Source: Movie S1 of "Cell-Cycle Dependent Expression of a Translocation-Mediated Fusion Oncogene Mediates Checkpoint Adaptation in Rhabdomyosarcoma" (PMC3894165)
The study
The authors use tumour cells from a conditional knock-in mouse model (Myf6Cre, Pax3:Foxo1a, p53), together with human tumour cell lines, to study how the fusion gene is expressed and what it does in tumour cells.

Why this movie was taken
It follows the reporter in living cultured mouse tumour cells by time-lapse confocal microscopy. eYFP (shown green) is made from the same mRNA as Pax3:Foxo1a, at the native Pax3 locus, so its brightness is used as a stand-in for expression of the fusion gene; the eYFP protein is long-lived, so its signal can outlast transcription. No treatment is mentioned, and which primary culture was filmed is not stated. Single panel, one channel, no separate DNA or nuclear marker. The printed clock runs from 0 to about 15 h over 91 frames, so about 10 min apart. A red scale bar is at the lower left, but its label is not readable.

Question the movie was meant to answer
Does eYFP brightness in individual cells stay the same or change over time, and does it bear any relation to cell division?

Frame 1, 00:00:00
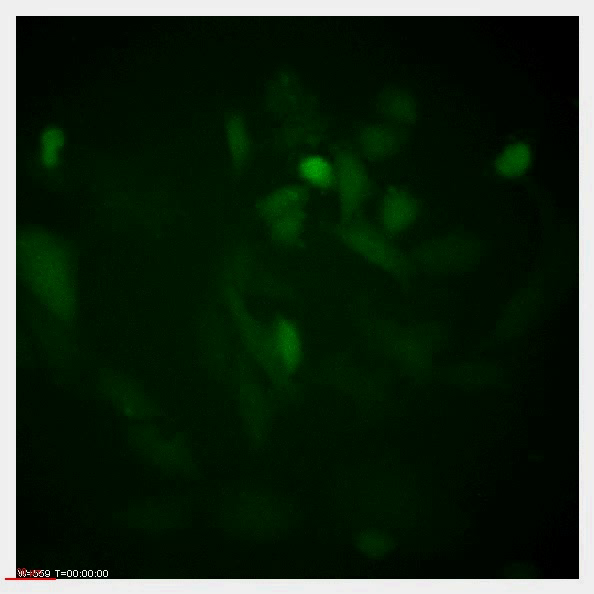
These mouse rhabdomyosarcoma cells carry Pax3:Foxo1a, a fusion transcription factor that joins Pax3's DNA-binding region to Foxo1a's strong activation domain and, from other work, holds cells in a proliferating, incompletely differentiated myogenic state. The native Pax3 regulatory region drives one mRNA encoding both fusion protein and eYFP, so the reporter follows output from that locus. The eYFP lasts for hours and is diluted mainly by growth and division, so it can rise soon after transcription increases but falls slowly when transcription stops. The movie asks whether each cell holds a fixed level or shifts level, perhaps in step with the cell cycle.

At the start, the culture is already heterogeneous: a few cells carry strong eYFP, several are intermediate, and many spread or spindle-shaped cells are barely above background, although all presumably carry the same allele. The signal fills whole cell bodies, as expected for a freely diffusing protein. The brightest cell, in the central cluster, is compact and rounded, as is another bright cell near the edge of the group. These could be approaching mitosis, loosely attached or dying; one frame cannot tell. Rounding also packs eYFP into a thicker cell, so their brightness need not mean higher expression. An elongated cell lower in the group is fairly bright too, so rounding alone probably does not explain the variation.

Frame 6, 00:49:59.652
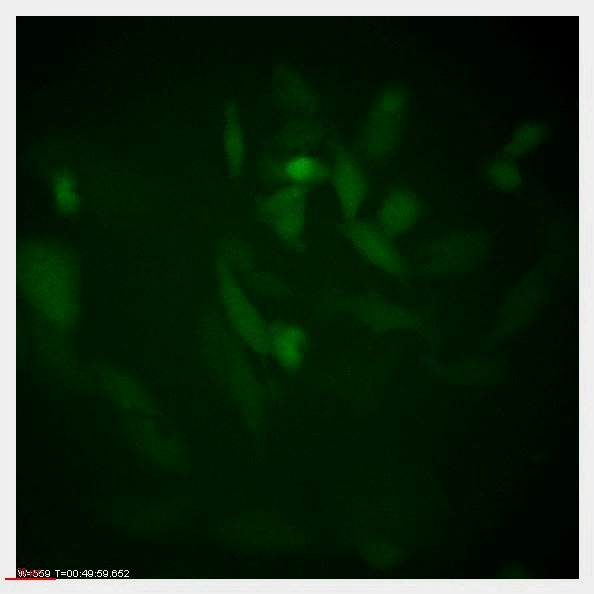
The rounded bright cell near the outer edge divides, which settles its earlier ambiguity in favour of mitosis. It elongates within about 10 minutes, narrows at its middle by 20, and by 30 has become two bodies that stay separate, consistent with an actomyosin ring completing the cleavage furrow. Both daughters inherit eYFP and look similarly bright, so the reporter was shared roughly evenly. Each is dimmer than the rounded parent, but splitting cytoplasm halves the amount of eYFP, not its concentration. The daughters' smaller, thinner bodies probably explain the drop, since long-lived eYFP would not vanish this fast if transcription stopped.

The brightest central cell keeps its strong signal while extending dimmer, flatter margins, without visibly dividing. The two-lobed cell at the opposite edge shifts and changes shape, but its fate is unclear. The spindle cell beside the lower bright cell looks brighter, though several cells sharpened together, so a focus change could contribute; increased expression is not yet established.

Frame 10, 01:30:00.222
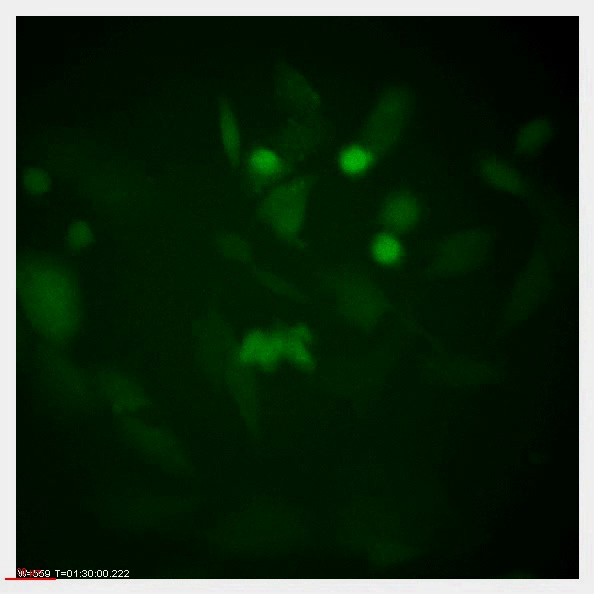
Several cells are now changing shape together, as expected in a fast-cycling tumour culture. Two spindle cells beside the central cluster retract and round up, one within a single 10-minute step and the other over about 20 minutes, leaving a thin tail before becoming spherical. This is probably mitotic rounding, driven by adhesion loss, cortical tension and swelling, though neither has divided yet. Both brighten sharply as they round; that is too fast for much new eYFP to be made and mature, so a thicker cell in the light path is the likelier cause.

The two-lobed edge cell, whose fate was unclear, separates into two similarly bright, small bodies that move apart, most likely daughters. The spindle cell by the lower bright cell also contracts and brightens, but the pair becomes a lumpy, multi-lobed mass, so division and blebbing or death both remain possible. The brightest central cell shifts away from its neighbour and stays bright without dividing, so high signal does not require imminent division.

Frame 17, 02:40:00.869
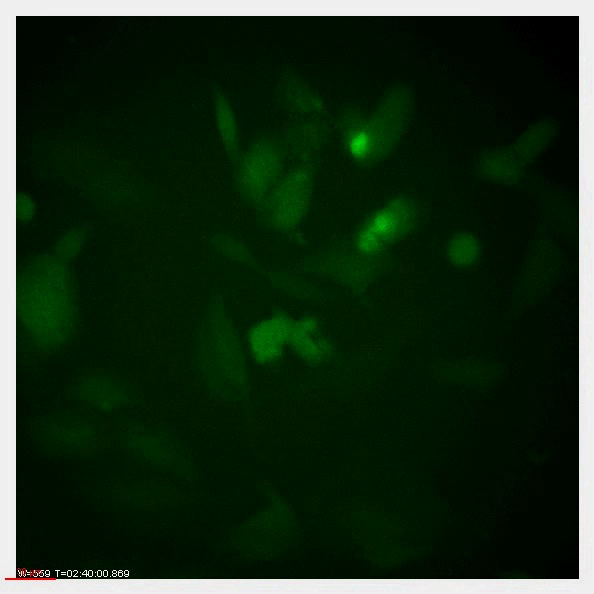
One of the two rounded spindle cells completes mitosis: it stays spherical until about 02:00, and by 02:20 it is two irregular bodies, both carrying eYFP. This confirms that its rounding was mitotic. The upper daughter looks brighter, but it overlaps a neighbour that adds signal, so unequal inheritance is not shown. The other rounded cell shrinks to a small, intense body with a faint lobe; it may be dividing out of plane or condensing as it dies.

The brightest central cell flattens and loses much of its brightness within one 10-minute step. Long-lived eYFP cannot be lost so fast, so rounding had inflated its apparent expression. Yet a dim spindle cell farther out has now rounded and remains much dimmer than the others did, suggesting that reporter content really does differ between cells.

Earlier daughters elongate and probably re-adhere. The multi-lobed pair keeps reshaping without resolving, which favours prolonged blebbing over simple cytokinesis, while its retained eYFP argues against membrane rupture.

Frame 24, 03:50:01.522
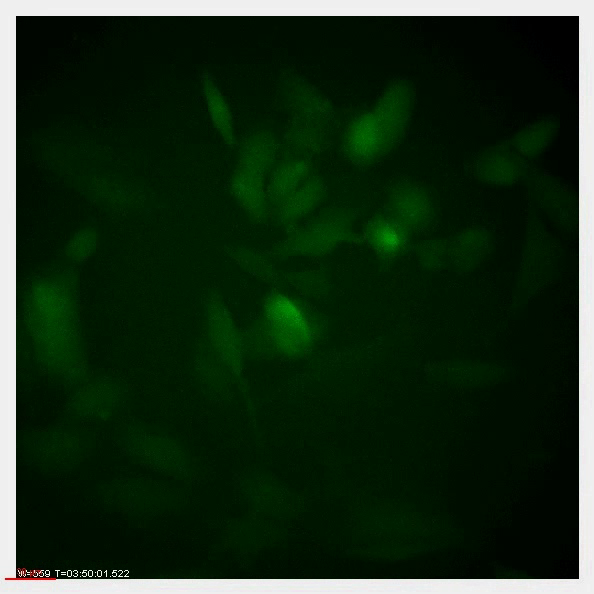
Several mitotic cells now finish division and re-spread, and their eYFP brightness rises and falls with shape. The dim rounded spindle cell breaks into lobed bodies by 02:50, then settles as two faint, flattening cells, almost certainly daughters. Their low signal supports a genuinely reporter-poor lineage, so division does not require strong eYFP. Near the lower edge, another dim cell rounds and brightens within 10 minutes, becomes lobed by 03:20, and spreads back into near-background by 03:40. This too was probably mitosis, with thickness rather than a burst of transcription changing its signal.

I had leaned toward prolonged blebbing in the multi-lobed pair and left death open for the small intense body, but both smooth out and re-spread, so the blebbing was probably the transient cortical unrest common around cytokinesis. The pair's bright strip may simply be overlapping cells. One compact cell, probably a daughter in the confirmed division, stays rounded and bright. A dark cleft appears in a central cell without prior rounding, so it may be a boundary between overlapping cells.

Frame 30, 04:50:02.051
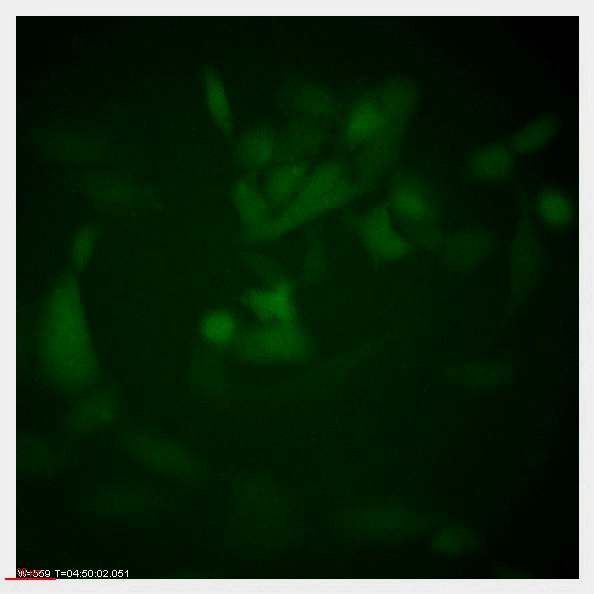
Two more cells enter what is probably mitosis while earlier dividers settle back onto the dish. The spindle cell beside the lower bright pair draws in its long tail, shortens over about 30 minutes, and is spherical by 04:30. A dim elongated cell at the outer margin thickens by 04:20 and is round 10 minutes later. Neither has divided yet. Both brighten as they round, again consistent with a thicker light path rather than a burst of transcription.

The compact presumed daughter shows the reverse: its bright lobe shrinks as the surrounding cytoplasm spreads, and by 04:30 it is broad and much dimmer, so it was re-adhering, not dying. The lower bright pair resolves into an angular upper cell and a broader, dimmer lower one, and its bright strip is lost, which supports overlap. The central cells slide and elongate until one lies diagonally beside a separate neighbour, favouring a boundary between cells as the earlier cleft. No lasting change in eYFP content is established.

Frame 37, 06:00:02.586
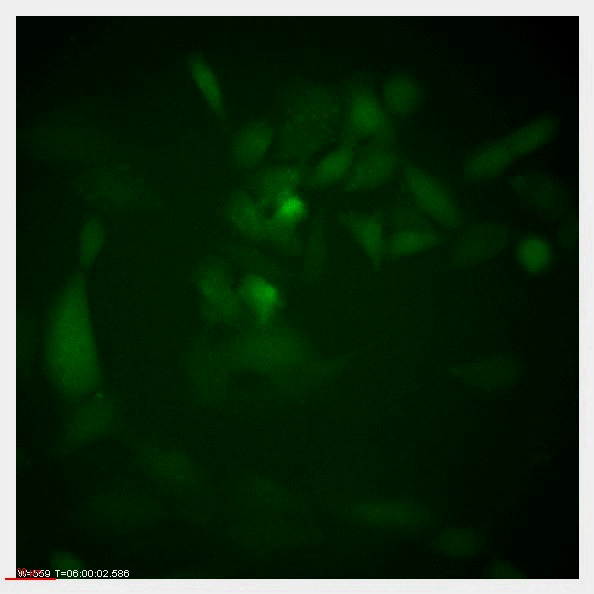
Both cells that had rounded now appear to divide, confirming the mitotic reading. The one beside the lower bright pair becomes two-lobed by 05:00, about 30 minutes after rounding, then spreads and dims by 06:00. Its daughters overlap, so their shares of eYFP cannot be compared. The outer cell divides in step with it: it too is two separate bodies by 05:00, 30 minutes after rounding, and these flatten and fade over the next 30 minutes. Its dim spindle neighbour then retracts and is round by 05:50, without yet dividing.

The central cell that I described as lying diagonally was probably two cells side by side. They pull apart from 05:10: one becomes a dim oval, while the other draws its length into a compact body within about 10 minutes and is a small, intensely bright sphere by 05:30 to 05:50. Contraction again probably concentrates existing eYFP, though how much expression adds is unknown. By 06:00 it is irregular beside a dark gap, so mitosis, detachment and early death all remain possible. Elsewhere, large dim cells keep low signal, so differences between cells persist.

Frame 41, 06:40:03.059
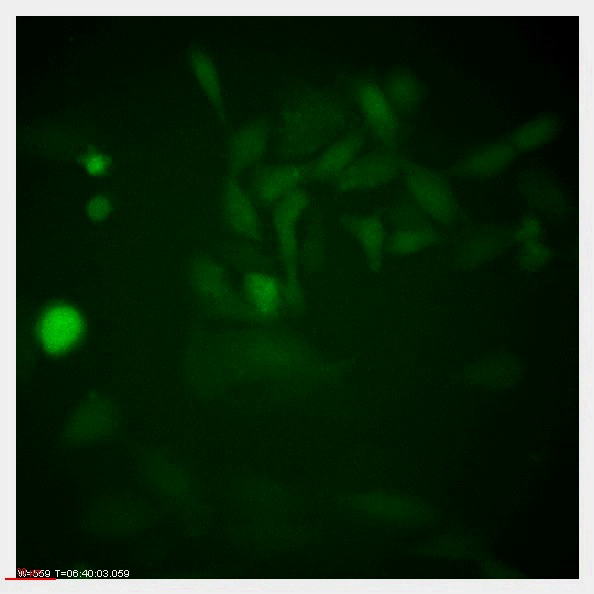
Three cells along the outer margin pull in their bodies at nearly the same time, probably by releasing adhesions and contracting their cortex. The large tapering cell is still extended at 06:10, shortens by 06:20 and is round by 06:30. Its peak eYFP brightness rises about 2.6-fold in those 20 minutes while its footprint shrinks to roughly half and its summed signal rises only by about half, which fits mainly existing protein packed into a thicker cell. The small neighbour at its tip also rounds but stays much dimmer, so rounding alone does not set brightness, although the larger cell is also thicker. Both are probably entering mitosis. A flat, dim cell beyond them collapses within 10 minutes into a small spiky body that stays ragged; mitotic retraction and early death both remain possible.

The rounded outer cell becomes two bodies by 06:10, only 20 minutes after rounding, and its daughters then spread irregularly and dim. The intense central cell probably divides as well: by 06:10 a dimmer, elongated second body lies against the compact one, which has lost over a third of its signal since 05:50. Both lengthen, and by 06:40 they form what looks like one slender spindle, probably two daughters end to end. Death now looks unlikely.

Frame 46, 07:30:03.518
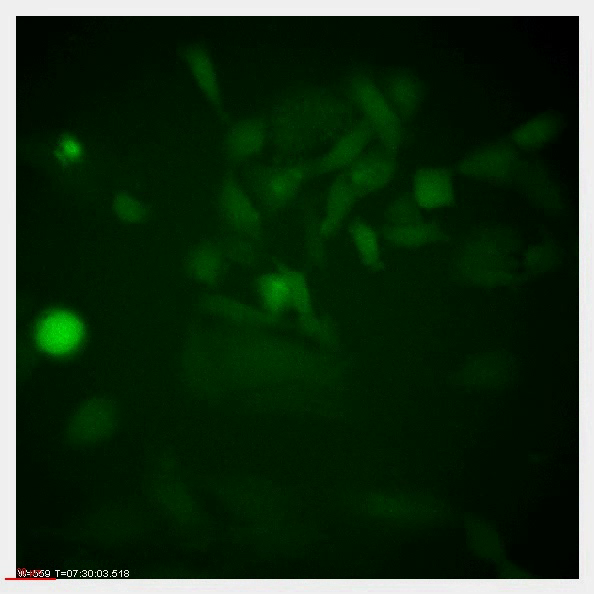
The large rounded cell at the outer margin is probably in a prolonged mitosis, perhaps waiting on chromosome attachment. It smooths into a near-perfect sphere by 06:50 but has no furrow by 07:30, an hour after rounding, whereas earlier divisions came about 20 to 50 minutes after rounding. Its eYFP stays high and nearly steady through that hour while its shape is constant, which fits a stable reporter pool.

I called its small neighbour probably mitotic, but it instead drifts toward the central group and turns oval without dividing, so that now looks unlikely. The spiky body stays ragged around a bright core, making death more likely, though its retained eYFP argues against membrane rupture.

In the central group, the slender spindle comes apart into two cells by 07:10, one moving toward the group's inner side and one settling against the brightest cell. There is now one more cell here than before the rounding at 05:30, which confirms division. Another broad spindle cell draws in its ends from about 07:10 and is compact and brighter by 07:30, possibly beginning mitotic rounding. Daughters at the opposite margin flatten and fade, again linking brightness to thickness.

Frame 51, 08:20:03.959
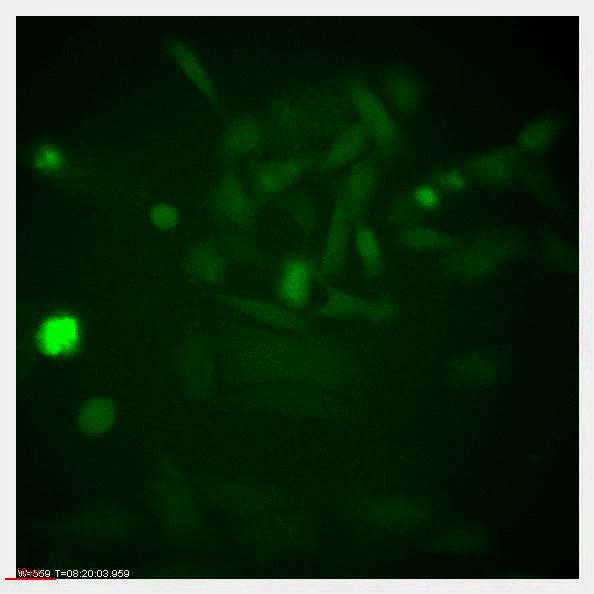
The large rounded cell at the outer margin probably begins to die after a long mitosis instead of dividing. Its sphere is only slightly distorted at 07:40, throws out a broad, dim lobe by 07:50, and by 08:00 has a ragged, blebbing outline with no separate daughters through 08:20. That fits apoptosis, in which actomyosin contraction drives blebbing, but its footprint has shrunk by only about a tenth, and blebbing also accompanies cytokinesis, so an out-of-plane division remains possible. Its eYFP climbs to saturation between 07:30 and 08:00. The summed signal also rises by at least 15%, so packing is not the whole explanation; a change in height or focus probably adds, because 30 minutes is too abrupt for a surge of expression. The retained signal means the membrane still holds. The spiky body also breaks into bright clumps, strengthening the case for death.

By contrast, the compact cell at the inner group's edge rounds by 07:40 and becomes two small bodies by 08:20, confirming mitosis. One is dimmer, but focus or height could explain that. The small drifting cell becomes spherical by 07:50 without dividing, so mitosis is possible again.

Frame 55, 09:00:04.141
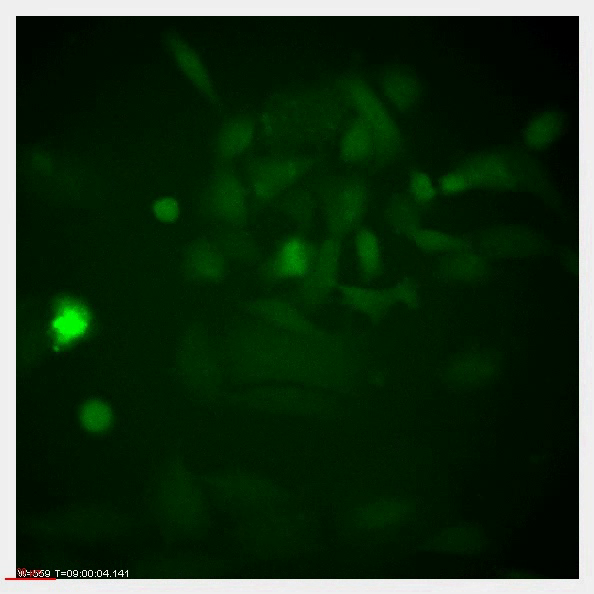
The large cell at the outer margin now looks committed to death: its bright body becomes lobed by 08:50, and by 09:00 a smaller saturated core sits within a dim halo, with a small eYFP-bearing fragment beside it. This fits apoptotic blebbing and fragmentation and makes an out-of-plane division unlikely. Enough eYFP remains to argue against complete rupture. The spiky cell's clumps drift outward until 08:50, then nearly vanish within 10 minutes. Lysis or detachment would explain that loss; switching off transcription would not, because existing eYFP persists.

The dim oval cell nearby becomes spherical and slightly brighter by 08:30, probably entering mitosis, but has not divided. The small drifting cell also remains round and undivided more than an hour after rounding, so delayed mitosis or poor adhesion are both possible.

The recent daughters at the inner group's edge elongate and reshape, and the initially dimmer one is the brighter by 08:50. That reversal suggests shape, height or overlap, rather than unequal inheritance, caused their earlier difference.

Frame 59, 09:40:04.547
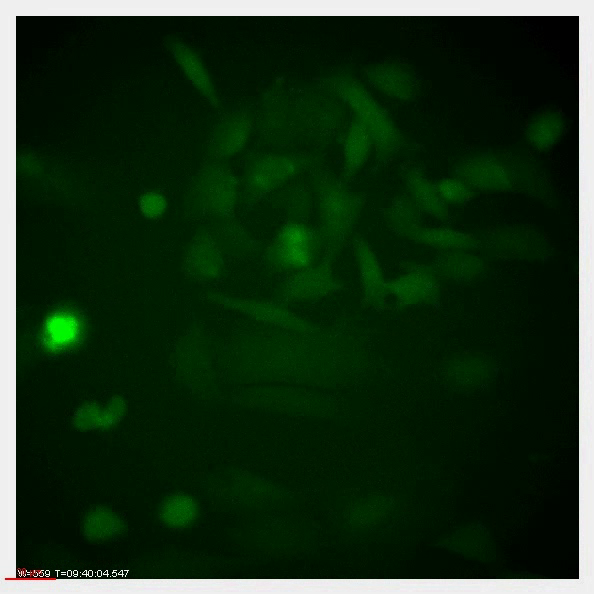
The dim oval cell at the outer margin completes mitosis: it stays spherical through 09:10, elongates by 09:20 and is two bodies by 09:30. It took about an hour from rounding to division, longer than most earlier cells, so a slow mitosis here is not necessarily fatal. Its daughters share similar, modest eYFP, again showing that division does not require strong reporter signal.

Two flat, near-background cells farther along that margin contract by 09:30 and are compact by 09:40, one round and one still slightly pointed. Both are probably entering mitosis, and their brightening within 10–20 minutes fits thickening better than new eYFP.

The dying cell's outline smooths and its separate fragment is no longer distinct, but its saturated core persists, so it has not lysed. The small drifting cell is still round and undivided nearly two hours on, favouring arrest or poor adhesion over normal mitosis. The brightest central cell becomes two-lobed without first rounding, so overlap is as likely as division.

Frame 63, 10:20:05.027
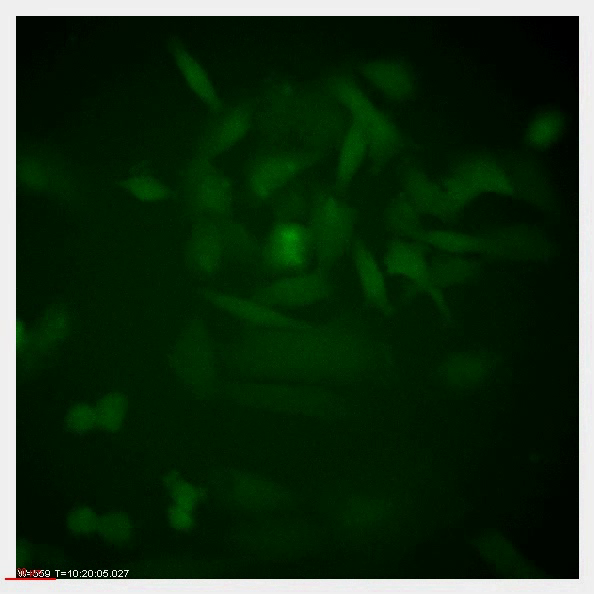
Two rounded cells near the outer margin divide almost together, confirming that both were in mitosis. Each is spherical at 10:00 and two separate bodies by 10:10, so cleavage took under 10 minutes, about 30 minutes after they became compact. One pair then looks knobbly, consistent with cortical blebbing around cytokinesis. Sister brightness is similar and modest, so eYFP was shared roughly evenly.

The saturated cell smooths by 09:50, becomes two bright lobes at 10:00, shrinks to one by 10:10 as a small bright spot appears at the field's edge, and is gone by 10:20. The haze left there is not its remnant but a flat, dim neighbour that has lain beside it for hours. The loss is too fast for transcriptional shutdown. Detachment or lysis seems likeliest; one lobe may have drifted to the edge, and the two-lobed stage leaves a very late division possible.

I favoured arrest or poor adhesion for the small drifting cell; it now stretches into a pointed spindle without dividing, so it is viable and re-adhering, which favours poor adhesion, though mitotic exit without division remains possible.

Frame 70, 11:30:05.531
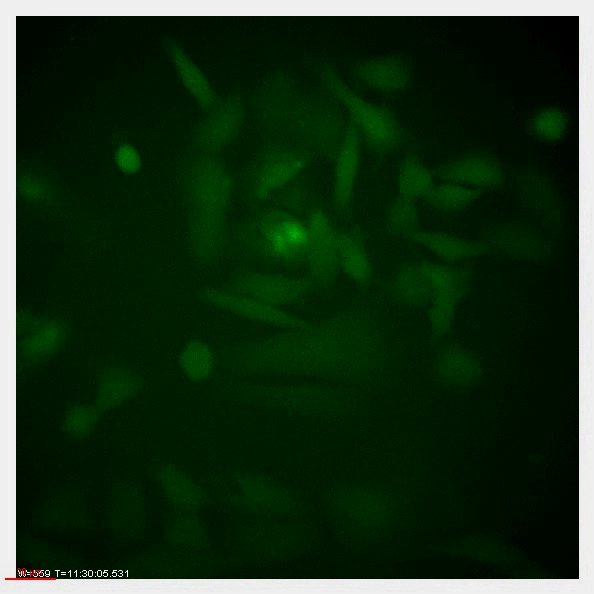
One dim, flat cell below the central group probably enters mitosis: it keeps its elongated outline through 11:20, then rounds and brightens by 11:30. Its peak brightness rises about 1.7-fold in this step but its summed signal by less than a fifth, so the eYFP has mostly been repacked rather than newly made. The daughters nearest the lower edge do the reverse, smoothing and fading toward background by about 11:00 as they re-adhere. The third pair also re-spreads, but one sister stays more compact, so sisters re-attach at different speeds.

I read the small drifting cell as re-adhering, but it retracts within 10 minutes and stays compact through 11:30 while moving outward. Its attachment is unstable, and it still has not divided.

The brightest central cell becomes wedge-shaped, then a patchy bright core within dimmer cytoplasm. No daughters separate, so overlap or reshaping now fits better than division.

At the outer edge, where the saturated cell vanished, the flat neighbour moves further into that space and brightens slowly as it becomes more compact. It was there before the loss, so it gives no evidence that the saturated cell survived or divided.

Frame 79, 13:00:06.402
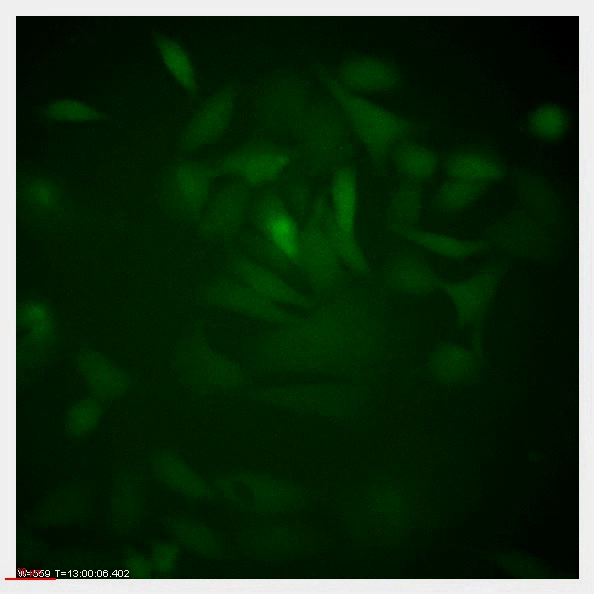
The small drifting cell finally re-adheres: it stays round through 12:00 as it moves farther outward, is already stretching by 12:10 and holds a spindle shape to 13:00. It has not visibly divided, so its long rounding fits poor attachment better than a failed mitosis.

The dim cell below the central group remains spherical until 12:00 and at 12:10 is two touching parts, about 40 minutes after rounding. One flattens at once while the other stays compact and brighter until about 12:30, then both merge visually into a broad, faint sheet. These are probably daughters re-attaching at different speeds, and their combined eYFP returns to what the flat cell carried before it rounded. At the lower edge, another cell is round by 12:30 and gives way to two small lobed bodies by 13:00, a new division.

The brightest central cell's patchy core consolidates into one tapered body that stays far brighter than its neighbours, supporting reshaping over division and a lasting difference in eYFP content. Beside it, one spindle cell slides onto another from 12:20 and grows brighter. A long dim cell on the group's outer side separates into two without rounding, so it was probably two overlapping cells. The irregular outer-edge body keeps its eYFP around a dark hollow, perhaps a vacuole or a gap between cells.

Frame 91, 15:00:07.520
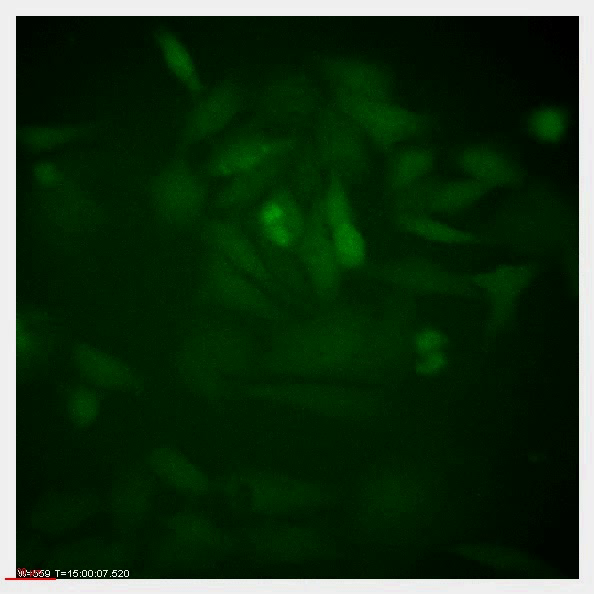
One more mitosis finishes at the inner group's lower margin. The dim oval cell becomes spherical by about 13:40, stays so through 14:40 and is two bodies by 15:00, roughly 80 minutes after rounding. Its daughters share similar, modest eYFP.

The bright spindle cell beside the brightest one, which has slid onto a dimmer spindle, gathers into a compact oval by 14:00. By 14:30 the oval lies at one end and a dimmer, tapered body trails from the other, more likely an overlapping second cell than a tail. The oval's brightness climbs gradually from 13:00 to 14:40, then drops by about a quarter by 15:00. The climb is slow enough for new eYFP to contribute, but overlap and thickening would raise it too, and no furrow appears. The brightest cell's core again becomes two-lobed within a dimmer outline; overlap, reshaping and division all remain possible.

The hollow outer body moves largely out of the field, so its fate stays unknown. Over 15 hours, dim and bright cells differ persistently and weakly labelled cells divide repeatedly. Apparent eYFP changes around mitosis largely track shape, so a slower, cycle-linked change in Pax3:Foxo1a expression is neither shown nor excluded.

